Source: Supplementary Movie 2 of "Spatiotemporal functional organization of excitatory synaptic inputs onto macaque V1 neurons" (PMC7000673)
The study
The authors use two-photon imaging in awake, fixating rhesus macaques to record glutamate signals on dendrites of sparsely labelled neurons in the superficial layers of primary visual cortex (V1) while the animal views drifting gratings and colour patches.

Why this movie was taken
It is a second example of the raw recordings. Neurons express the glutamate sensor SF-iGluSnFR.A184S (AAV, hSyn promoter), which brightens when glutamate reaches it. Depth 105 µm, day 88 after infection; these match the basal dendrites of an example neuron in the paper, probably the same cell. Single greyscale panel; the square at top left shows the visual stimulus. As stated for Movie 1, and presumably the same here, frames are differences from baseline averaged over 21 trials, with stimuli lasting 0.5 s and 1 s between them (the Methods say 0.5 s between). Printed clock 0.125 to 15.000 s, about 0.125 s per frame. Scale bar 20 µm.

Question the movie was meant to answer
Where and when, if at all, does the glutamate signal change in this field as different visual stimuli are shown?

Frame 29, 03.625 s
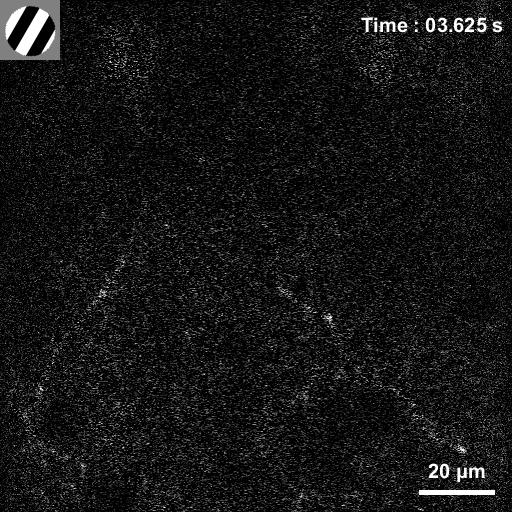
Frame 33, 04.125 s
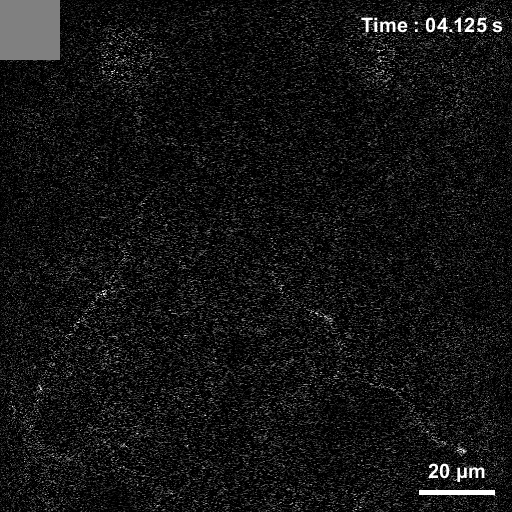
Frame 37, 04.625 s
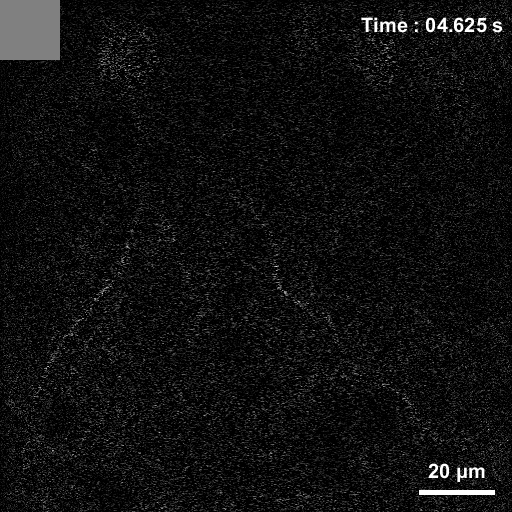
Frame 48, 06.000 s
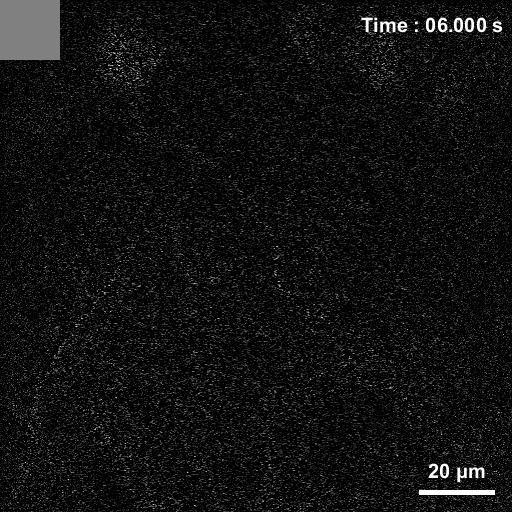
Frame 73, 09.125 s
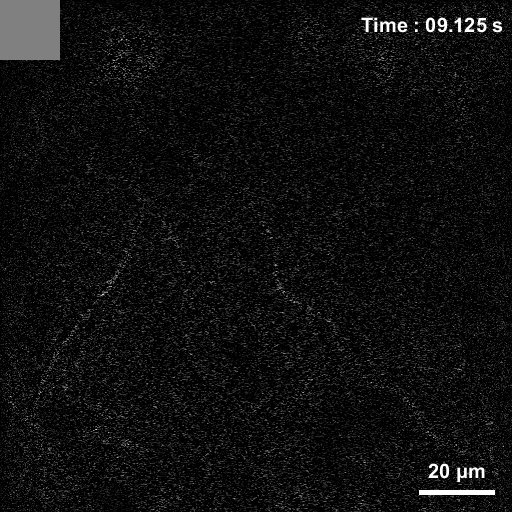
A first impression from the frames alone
One mid-shaft site answers the steeper oblique grating, cyan onset and black offset. The late spot after the black disc (frames 117-120) was linked to cyan in the notes, but it also appears to match, within about 1-2 µm by eye, the mid-shaft site driven by the steeper oblique grating (frames 29 and 31). Light increment alone therefore looks incomplete: every grating contains light bars, yet the vertical and shallow oblique gratings left this site nearly silent. An orientation-selective input with a preference for light increments, or several differently tuned inputs on one short stretch, could explain it. The offset response was still rising when the movie ended, which is slower than most onset responses.

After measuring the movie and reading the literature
Two neighbouring inputs; one brightens after black disappears
What looked like one spot on a monkey visual-cortex dendrite is two spots about 1.5 micrometres apart: one answers a tilted grating, and the other answers cyan, more weakly magenta, and also brightens in the half second after a black disc disappears.

Two things limit this result. There are no single trials or eye traces, and this recording's colours were probably not luminance-matched. The cause of the late response is therefore untested.

The first reader proposed that one place on the left oblique dendrite answers the steeper grating, cyan onset and black offset. The responses are real, but the place is not single. Along the branch the grating spot sits at 68.7±0.13 px and the cyan spot at 74.5±0.11 px, with no overlap in any of four frames each. 2D fits give the same 1.5 µm gap. Local image shift is at most 0.43 px, and recurring sites repeat within 1.5 px. A two-component fit shows each spot nearly silent to the other's stimulus. The reader's refutation condition is met for grating against cyan.

The late spot lies 0.2 µm from cyan's. It is absent during black and clear in frames 118 to 120, 18.6 robust s.d. above the field. Black onset excites a different spot, 5 µm away. Among onset-defined sites it is 1 of 85 silent site-stimulus pairs to brighten afterwards, and remains the only one with 75 sites (1 of 353); at a low threshold 6 of 85 pass. Late signals after yellow and magenta on the same branch reach over half its size, though they do not rise.

It could be an input preferring light increments, or a cone-opponent input rebounding as black returns to grey. Silence after yellow offset argues against a simple blue-increment input. Movie 1 shows 4 of 46 cyan-silent sites brightening after cyan, all driven by magenta onset, but 0 of 26 after red; a rule linking late signals to preferred colour was not supported in two of three tests. I claim no general rule. A few odd trials or gaze shifts stay possible at about 30%.

The source paper already says adjacent inputs can differ between orientation and colour and maps them interdigitated (Fig. 2; Supp. Fig. 6). It measures responses only during stimuli. This recording appears in Fig. 5 and Supp. Figs 1 and 2, with no offset analysis that I found. Cell-level papers describe sign-specific cone signals in V1. What is left is one cyan-driven spot with a delayed black-offset response: a new case of a known kind. Single trials with white and blue discs and longer blanks would test it.

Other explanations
1. ONE SITE, one orientation-selective light-increment input (reader's first option). Against: 5.8 px separation, 0 of 4 overlapping single-frame centres, mutual silence. About 4%.
2. SEVERAL DIFFERENTLY TUNED INPUTS on a short stretch (reader's second option): supported for grating versus cyan. Cyan and after-black may still be two inputs closer than resolution; not excluded, about 30%.
3. IMAGE SHIFT. Against: local shift at most 0.43 px. About 1%.
4. LATE SPOT IS NOISE. Against: 18.6 robust s.d., three consecutive frames, on the cyan site. For: weaker late peaks exist elsewhere on this branch. About 4%.
5. FEW TRIALS OR GAZE SHIFT after offset. For: slow rise; loose 2-degree fixation window against a 1-degree patch. Against: no comparable event at the other 7 sites silent during black. Cannot be run; about 30%.
6. NEXT STIMULUS leaking in. Against: present from frame 118; random order. About 3%.
7. SLOW SENSOR DECAY from black onset. Against: B is silent during black; the black-onset spot is 20 px (5 µm) away. About 1%.
8. OUT-OF-PLANE OR NEIGHBOURING AXON/DENDRITE SIGNAL on the shaft. Stated axial resolution is 2 µm; not testable in one plane. About 10%.

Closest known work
NEAREST: PMC7000673 (opened, source): same recording; already reports adjacent inputs with mixed orientation and colour preferences. Left as new: only a response after black offset at one cyan-preferring site.

PMC8055908 (opened passages; macaque V1 calcium imaging): sign-specific cone clusters, +S ON and -S OFF cells. Same: signed colour signals in superficial V1. Differs: cell bodies, not dendritic input spots; no black-offset/cyan pairing in the passages read.

PMC9596481 (opened passages): cone-opponent ON/OFF domains, S-ON bias to blobs. Same: supplies candidate inputs for B. Differs: cell and map level.

PMC8755737 (opened passages): V1 responses to black and white surface switches. Differs: not colour, not input spots; no offset result in the passages read.

Not opened, seen in listings only: PMC10250197, PMC8920507, PMC6391066.

Established knowledge, not tested here: ON and opponent cells commonly respond when the opposite stimulus is removed.

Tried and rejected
- One shared site: rejected by centroids and two-component fit.
- Registration shift: rejected globally and locally.
- Blue-increment input alone: predicts a response after yellow offset, which is absent.
- General rule linking late signal to preferred colour: Movie 2 late-after-black vs cyan onset n=8, rho 0.38, p=0.35; Movie 1 late-after-red vs cyan onset rho 0.14, p=0.49; late-after-cyan vs red onset n=46, rho 0.38, p=0.009 uncorrected. Not claimed.
- Uniqueness at every threshold: fails at late >15 (6 of 85).
- First search of all late-dominant peaks (96 in Movie 2, 52 in Movie 1) picked up shaft and cell bodies; replaced by onset-defined sites.
- Two Movie 1 examples after red offset (206,308 and 219,439), striking in raw traces, were not kept: 0 of 26 red-silent onset-defined sites passed.

